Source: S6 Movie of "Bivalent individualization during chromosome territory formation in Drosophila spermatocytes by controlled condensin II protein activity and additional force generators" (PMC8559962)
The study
The authors use live imaging of fly testis cells to study how paired homologous chromosomes (bivalents) come to occupy separate nuclear regions before meiosis I, and what condensin II proteins, including Cap-D3, do in this. Fly males lack crossovers; a protein system called alternative homolog conjunction, which includes UNO, links homologs instead.

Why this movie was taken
To follow UNO in a Cap-D3 mutant (Cap-D3 EY00456 over a deficiency) spermatocyte during meiosis I. Green shows two EGFP fusions: UNO-EGFP, a prominent dot on the sex chromosome pairing region (yellow circle), and Cenp-A/Cid-EGFP, weaker centromere dots (small white dots and tracks, added in the later part). Magenta is the histone His2Av-mRFP (chromatin), with display settings adjusted over time. Single-panel maximum intensity projection of 46 planes 0.5 µm apart, one stack every 45 s; clock in min:sec from movie start, 0:00 to 86:15. Scale bar 2 µm. Drift correction following the UNO signal keeps the cell centred for part of the movie.

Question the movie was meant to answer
How does the UNO-EGFP signal behave over time in a spermatocyte lacking Cap-D3 function, relative to the chromosomes and centromeres?

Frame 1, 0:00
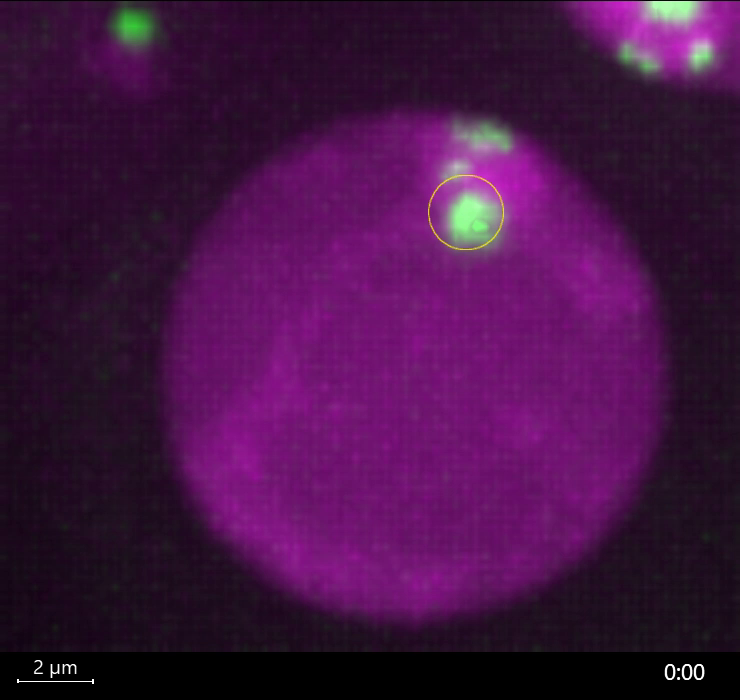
This is a primary spermatocyte preparing for meiosis I, when homologous chromosomes must be pulled to opposite poles. Male flies make no crossovers, so alternative homolog conjunction proteins, including UNO, hold homologs together; X and Y are joined mainly at their rDNA repeats, associated with the nucleolus. Normally, the large bivalents (X–Y, second and third) move into well-separated territories at the nuclear periphery, condense, attach to the spindle through their centromeres, and lose UNO as homologs part at anaphase I. Condensin II helps establish those territories. Here Cap-D3 function is impaired, so the movie tests whether UNO still behaves normally when chromosome organization is disturbed.

The cell is still in prophase I: the nucleus is round, about 13 µm across and sharply bounded, suggesting an intact envelope. His2Av fills it diffusely, with only faint denser regions and no compact chromosomes or clear separate territories. Much of this haze is probably unincorporated histone, and the projection overlays chromatin from different depths, so one frame cannot establish a territory defect. UNO forms a strong focus at the X–Y pairing region, beside the densest chromatin. Weaker EGFP patches nearby, toward the nuclear edge, are probably clustered centromeres carrying Cid, though the shared EGFP tag cannot exclude UNO.

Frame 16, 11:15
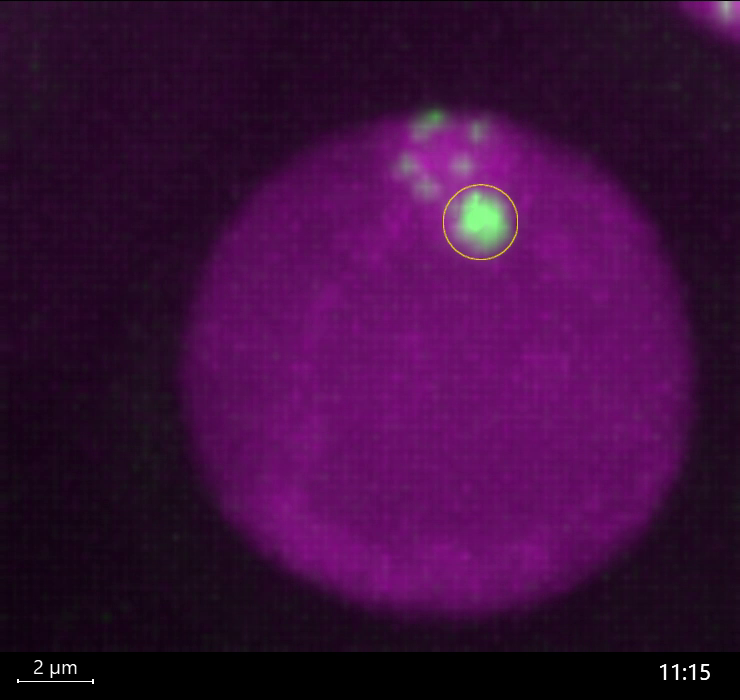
The spermatocyte remains in prophase I: the nucleus keeps its sharp, round boundary and size, and His2Av shows no compact chromosomes, so neither envelope breakdown nor obvious condensation has begun. UNO stays in one compact focus whose small brightness changes show no trend, suggesting that the X–Y pairing region is still joined.

The weaker EGFP patches resolve into several dots as early as 1:30 and then rearrange, with about seven distinguishable at 4:30 and about six at 11:15, two of them nearly touching. Their number and size strengthen the reading that they are Cid-marked centromeres. They shift relative to one another and to UNO, probably through chromatin motion and some nuclear rotation, yet all stay in the same peripheral, denser chromatin patch.

In normal late spermatocytes, centromeres of different large bivalents would be expected in separate territories. Each bivalent carries two, so six or seven dots in one patch must come from at least three and probably all four bivalents. That fits failed individualization without Cap-D3, although the projection could overlay centromeres at different depths and some dots could be weak autosomal UNO.

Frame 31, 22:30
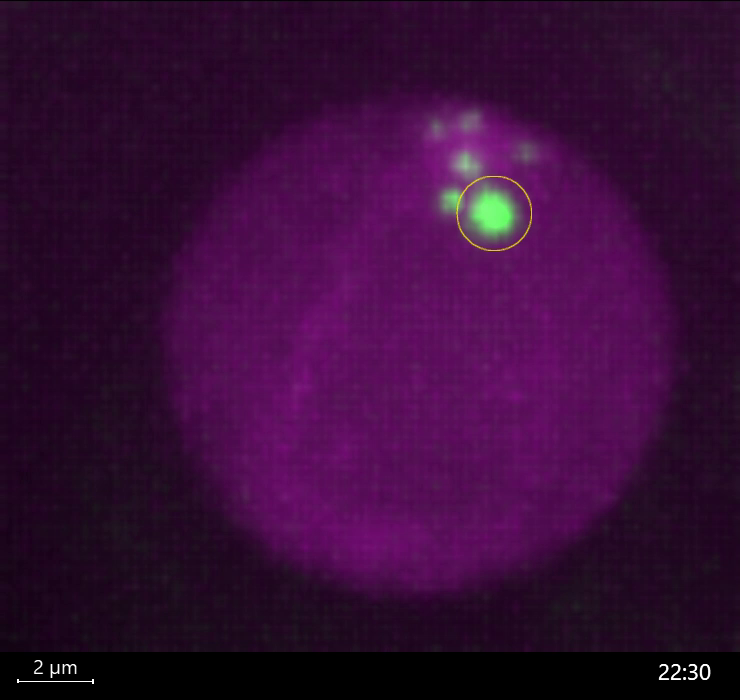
The spermatocyte is approaching the end of prophase I, and its envelope is probably starting to leak unincorporated histone. The nucleus is still round and about 13 µm across, but its diffuse His2Av, steady until about 21:00, has dropped by roughly a sixth at 22:30 while the cytoplasm around it brightens slightly. Bleaching or a display change would not be expected to move the two in opposite directions. No compact chromosomes have appeared.

The X–Y pairing region keeps its UNO in one body. The focus has been mottled and somewhat elongated through most of prophase, then becomes smooth and brighter at its core by 22:30, without gaining much total signal. In other work UNO occupies several subnucleolar foci that coalesce into a single dot as meiosis I begins (PMC7529252), so this is probably that coalescence, though a turn of the focus or display saturation could contribute. It never splits, so X and Y are probably still conjoined.

The probable centromere dots keep rearranging, one now lying against UNO, yet five or six remain in the same patch. That persistence modestly strengthens the case for poorly separated bivalents without Cap-D3.

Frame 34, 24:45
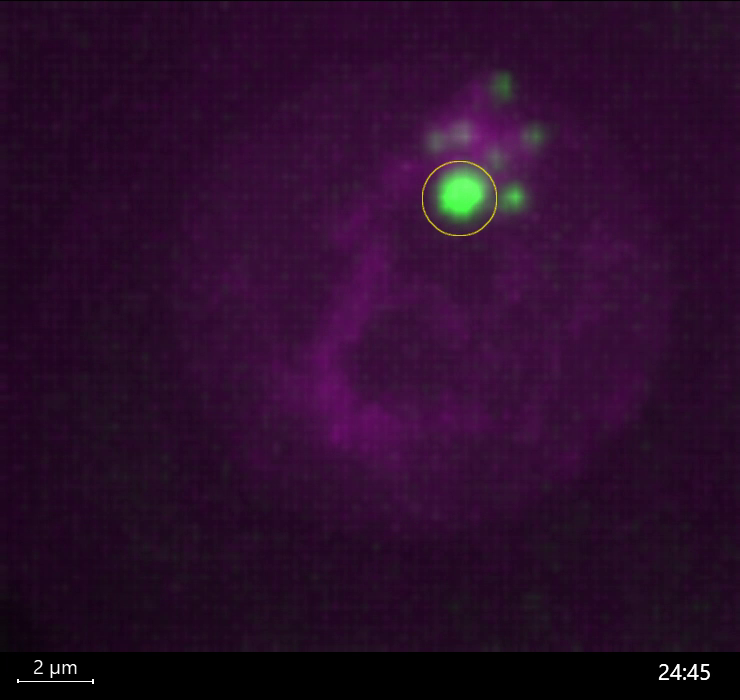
The spermatocyte is entering meiosis I: its nuclear envelope is becoming permeable, so unincorporated His2Av escapes into the cytoplasm. The nuclear haze falls steadily from 22:30 to 24:45, losing about a third, the cytoplasm brightens to a maximum near 24:00, and the boundary fades. Chromatin strands stay visible meanwhile, so a display change alone is unlikely. In fly spermatocytes the lateral envelope persists through the divisions, with openings at the poles (PMC5957430), so this is leakage rather than disassembly.

With the haze gone, chromatin appears as long, thin strands, one running over 7 µm from near the centromere patch to the opposite side of the nucleus. They are probably bivalent arms that were hidden before, and may also be starting to condense; three compact, separate masses are not seen.

UNO stays in one round, bright and now smooth focus, so the X–Y link probably survives permeabilization. About six probable centromere dots now resolve in the same patch. Since sister centromeres normally stay together and each bivalent has two pairs, six dots imply at least three of the four bivalents, strengthening the case for failed territory separation.

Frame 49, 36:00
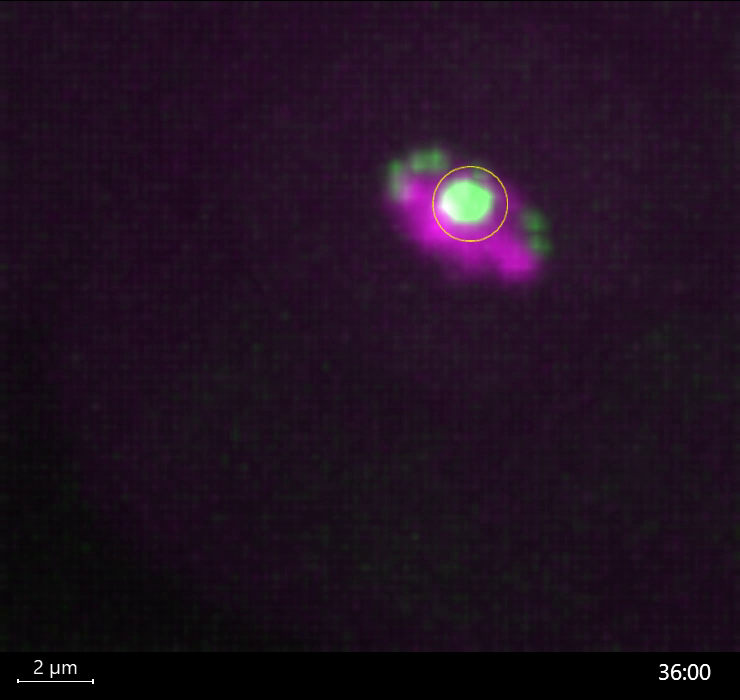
The spermatocyte condenses its chromosomes and is now in prometaphase I, with the spindle probably beginning to pull on the centromeres. By 27:00 most chromatin has gathered into one irregular mass about 5 µm from UNO, joined to the centromere patch by a strand. That strand shortens until, by 34:30, chromatin, UNO and centromeres form one compact body. Condensation thus proceeds despite impaired Cap-D3, probably through condensin I. A control cell filmed without the UNO label instead condenses three separate masses, so one dominant mass from the outset supports failed individualization. The single body at 36:00 is weaker evidence, since normal bivalents also converge at metaphase I.

The centromere patch breaks up between about 29:00 and 32:15: by 30:45 a pair of dots rides on the condensing mass over 2 µm from UNO while the others lie beyond UNO, and at 32:15 one dot lies well away from the chromatin on the opposite side. By 36:00 the dots form two groups about 3.5 µm apart along the chromatin edge. Microtubule attachment probably drives this, but bi-orientation is not established. UNO remains one strong focus, its paler look reflecting overlap with His2Av, so the X–Y link probably still holds.

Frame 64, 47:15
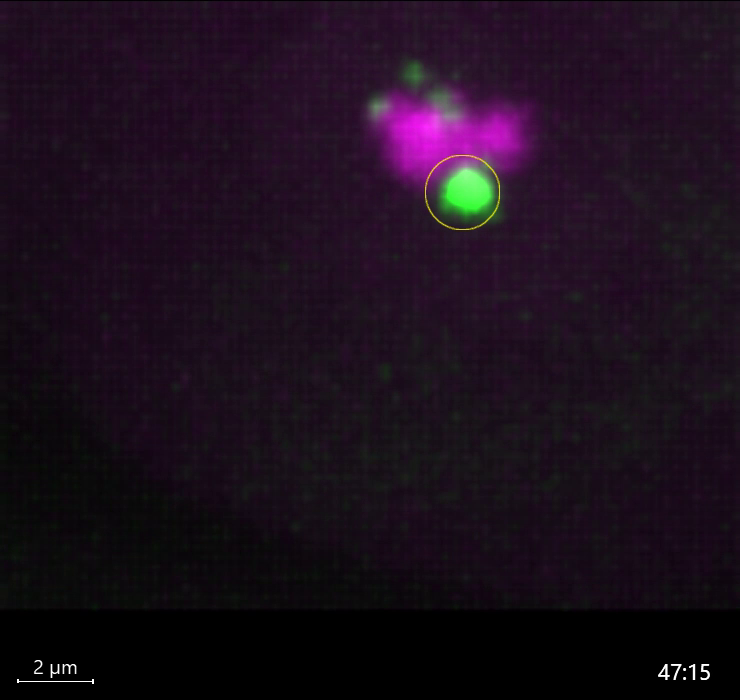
The spermatocyte remains in prometaphase I, with its chromosomes apparently being pulled back and forth and no anaphase separation. The outermost Cid dots on opposite sides of the complex move from about 4 µm apart at 36:00 to nearly 6 µm at 41:15, when one dot leads the chromatin by about 1 µm, then lie about 4 µm apart again by 47:15. Changing microtubule pulls and attachments probably explain this, although rotation in projection could contribute.

The X–Y pairing region shifts from overlapping the chromatin mass to its border, protrudes most around 42:00–43:30, then lies against it again. A weak dot on each side of UNO suggests that X and Y centromeres may be pulling on a still-conjoined region, but the dots cannot be assigned to chromosomes. UNO stays bright and undivided, so there is no sign of the loss expected at anaphase I.

The chromatin becomes two-lobed but stays connected. Without chromosome-specific labels, this could be tangled bivalents or ordinary prometaphase crowding.

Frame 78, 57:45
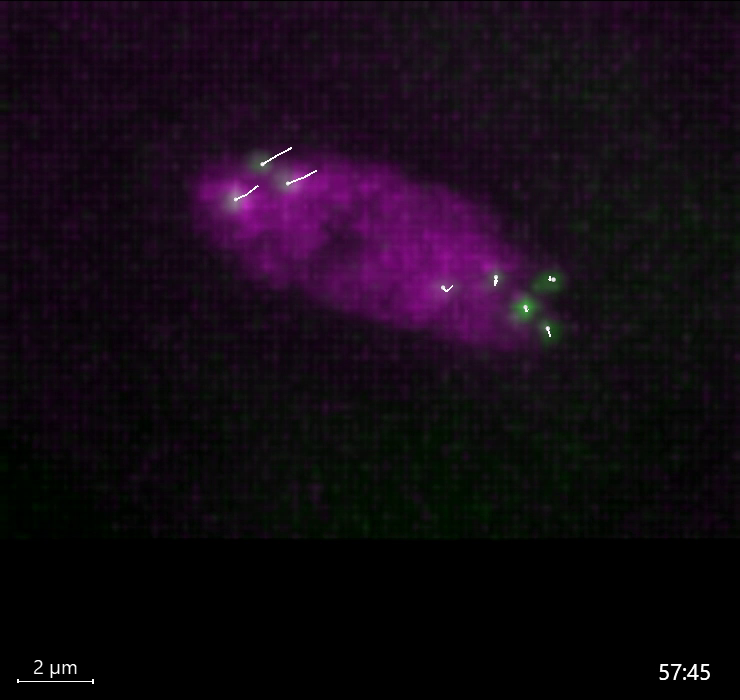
The spermatocyte has entered anaphase I: UNO is lost and the centromeres move poleward, but the chromatin fails to split. The UNO focus is steady until 51:45, starts to dim at 52:30 as the chromatin loosens and lengthens, falls to about half at 53:15 and to faint remnants at 54:00, and is gone by 55:30. In normal cells separase cleaves UNO, and the X–Y dot fades within about nine minutes, splitting into two remnants (PMC7529252). Loss here takes about three minutes with no visible split, so the release step probably works despite impaired Cap-D3. Autosomal UNO is too weak to follow here, so this reports X–Y release only.

The outermost Cid dots spread from about 4 µm apart at 47:15 to 6 µm at 52:30 and 9 µm at 57:45, slowing late. They confirm bi-polar pulling, yet His2Av chromatin stretches into one continuous body about 10 µm long, where normal homologs would leave two separate masses. Unresolved links between chromosomes, probably entanglement, bridge the poles.

Eight tracked centromeres, the number expected for four bivalents, segregate three to five rather than four to four, suggesting missegregation. UNO vanished at the five-centromere end, so X and Y may have gone together, but no dot identifies them.

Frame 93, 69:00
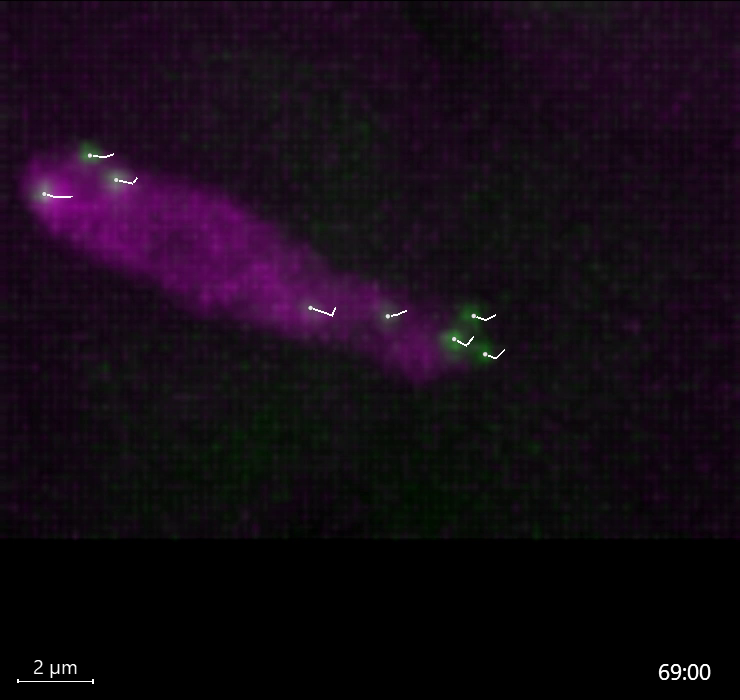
The spermatocyte continues anaphase I, but its chromosomes still cannot part. The leading Cid dots at opposite ends spread from about 9 µm apart at 57:45 to 12 µm at 65:15, then barely further by 69:00, probably as spindle elongation nears its limit or the chromatin resists. His2Av chromatin stretches to 12–13 µm and thins, yet stays continuous. UNO has not returned, so persistent X–Y linkage by UNO is an unlikely cause of the bridge. Autosomal UNO cannot be followed here, so entangled DNA is the likelier cause but residual autosomal conjunction is not excluded: in Cap-H2 mutants, loss of the autosomal conjunction factor Teflon suppresses such bridges (PMC2562520).

Strain is uneven. The three leading centromeres at the five-centromere end form a tight cluster, while two others fall behind, the rearmost trailing by about 4 µm instead of 2.5. It also moves away from the opposite group, so it still sides with the five, though it may be tethered by entangled arms or attached to both poles. Most chromatin remains toward the three-centromere end and tapers around the laggards, suggesting that arms of the five trail behind their centromeres.

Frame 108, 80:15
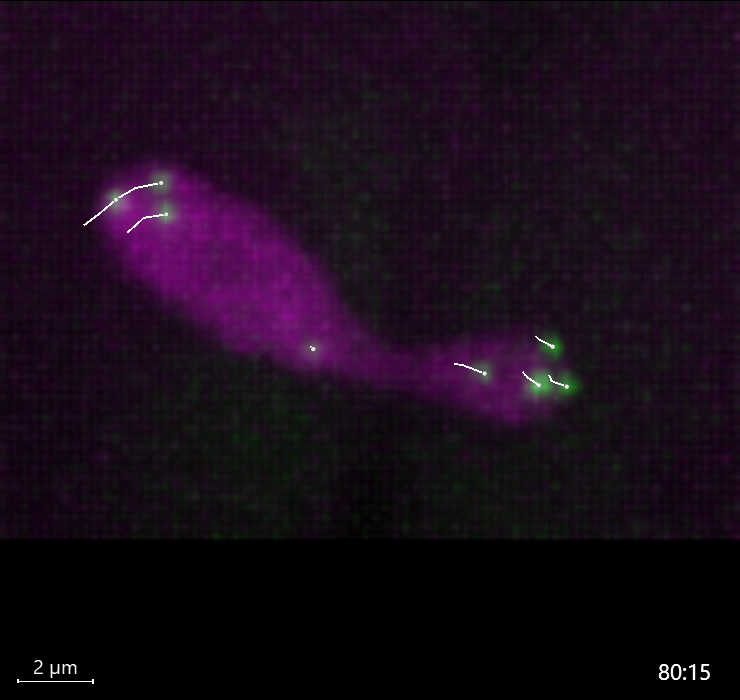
The spermatocyte has reached late anaphase or telophase I, with a thinning but unbroken bridge between unequal chromatin masses. The leading centromeres reach about 13 µm apart by 71:15 and then stop separating, so spindle elongation has probably ended. A neck nevertheless forms in the His2Av chromatin, thinning most after 76:30. Over the same minutes the diffuse cytoplasmic signal develops a dark cleft beside the neck, clearest near 80:15. An ingressing cleavage furrow is therefore probably squeezing the bridge, although without a membrane marker stretching of entangled arms cannot be excluded as a contributor.

The rearmost centromere reverses. Until 76:30 it holds about 7 µm from the middle of the three-centromere group, then it returns to about 5.5 µm, while the other laggard stays with its leaders and the gap between the two laggards grows to about 4.5 µm. Recoil of tethered arms, a merotelic attachment or the furrow pushing chromatin aside could move it back. The earlier 3:5 split therefore now looks like 4:4 across the neck, but equal numbers do not show that homologs parted correctly, and most chromatin remains on one side. UNO stays absent, so the bridge persists without detectable UNO.

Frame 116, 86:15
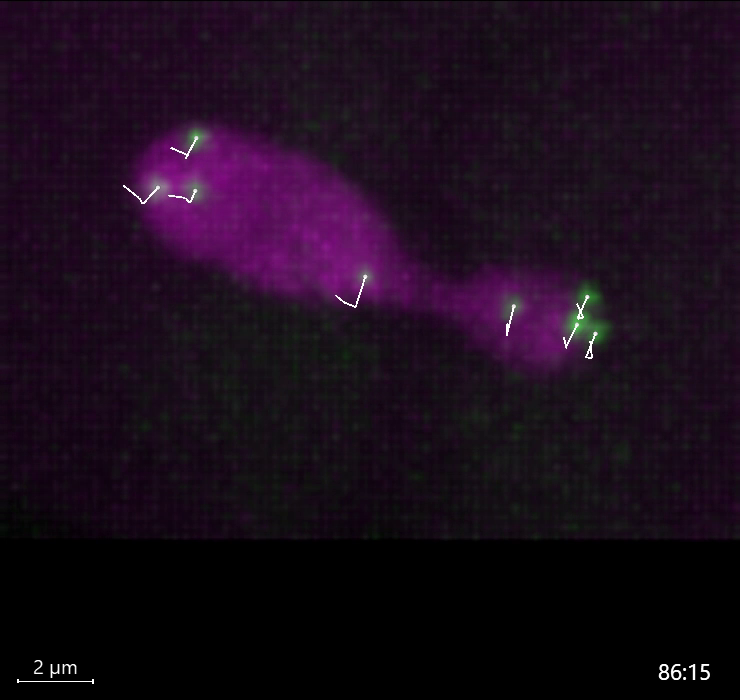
The spermatocyte is probably in telophase I, and its segregation has stalled: poleward movement is over, but the chromatin bridge remains. The leading centromeres stay roughly 12–13 µm apart, slightly closer at the end. The two laggards remain about 4–4.5 µm apart on opposite sides of the neck, so the rearmost centromere's recoil has largely stopped. The jumps shared by all Cid dots are whole-cell movement or drift, not individual pulling.

The smaller His2Av mass looks rounder and holds only about a fifth of the chromatin signal despite the 4:4 centromere arrangement, consistent with arms trapped across the division plane. The neck is thinnest around 81:00–84:45 and then slightly thicker, never breaking. The cytoplasmic cleft beside it is deepest near 81:00 and shallower by 86:15, so a furrow probably pinched the bridge without cutting it, perhaps relaxing or turning out of view; cytokinesis cannot be confirmed.

UNO has not reappeared some 30 minutes after its loss. This cell therefore removes detectable X–Y UNO abruptly at anaphase onset despite impaired Cap-D3, yet still cannot separate its chromatin. Residual entanglement, probably from failed territory separation, explains this better than retained X–Y conjunction, although weak autosomal conjunction could persist unseen.

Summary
Male flies lack crossovers, so conjunction proteins including UNO hold homologs together until anaphase I, while bivalents normally occupy separate territories. In this Cap-D3 mutant spermatocyte, five to seven probable centromere dots share one peripheral patch beside the UNO-marked X–Y pairing region (1:30–24:45), suggesting failed territory separation. The nuclear envelope becomes permeable from about 21:45 to 24:45, revealing long chromatin strands. Chromatin condenses by 27:00 into one dominant mass, where a control cell forms three, and joins UNO and the centromeres by 34:30. During prometaphase, centromeres shift back and forth while UNO stays intact. Between 52:30 and 55:30 UNO disappears and centromeres move poleward, reaching about 12 µm apart by 65:15 and 13 µm by 71:15. Chromatin stretches but never splits. A neck thins beside a cytoplasmic cleft, one lagging centromere reverses, and at 86:15 a bridge still joins two unequal masses. The chromosomes thus lose detectable conjunction protein but remain connected, probably by entanglement.

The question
UNO remains one strong, undivided focus at the X–Y pairing region through prophase and prometaphase, moving from the centromere patch to the border of the condensed chromatin. It starts to dim at 52:30, about 30 minutes after the envelope becomes permeable, is faint at 54:00 and gone by 55:30, as centromeres move apart, and does not return by 86:15. In otherwise normal cells UNO also drops about 30–40 minutes after that point (PMC7529252), so timing looks normal, but chromatin remains bridged. The movie clearly answers how X–Y UNO behaves in this cell. It only partly answers why chromatin bridges: entanglement is inferred, weak autosomal UNO cannot be followed and may persist, and one cell without a UNO-labelled control cannot show that Cap-D3 loss is the cause, although anaphase I bridges are reported in other Cap-D3 mutant cells and not in wild type (PMC2562520).

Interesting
1. One lagging centromere reverses after 76:30, changing an apparent 3:5 split to 4:4 across the neck. Tethered-arm recoil, merotelic attachment or furrow pressure could cause this. The reversal is fairly certain, its cause is not. Imaging labelled microtubules and cutting the bridge by laser would distinguish them.

2. Chromatin stays mostly on one side despite the 4:4 centromeres, with about a fifth of the signal in the smaller mass (80:15–86:15). Arms may be trapped across the division plane. A dark cytoplasmic cleft beside the thinning neck makes a squeezing furrow likely. The asymmetry is clear, the furrow is probable. Chromosome-specific arm labels and a membrane or myosin marker would test this.

3. The UNO focus looks mottled through most of prophase, then smooth with a brighter core from 22:30, as permeabilization begins. Subnucleolar UNO foci may be coalescing, as described in other work (PMC7529252). Confidence is moderate because rotation and display saturation could mimic it. Measuring focus volume and total intensity in 3D alongside a nucleolar marker, in mutant and control cells, would test this.

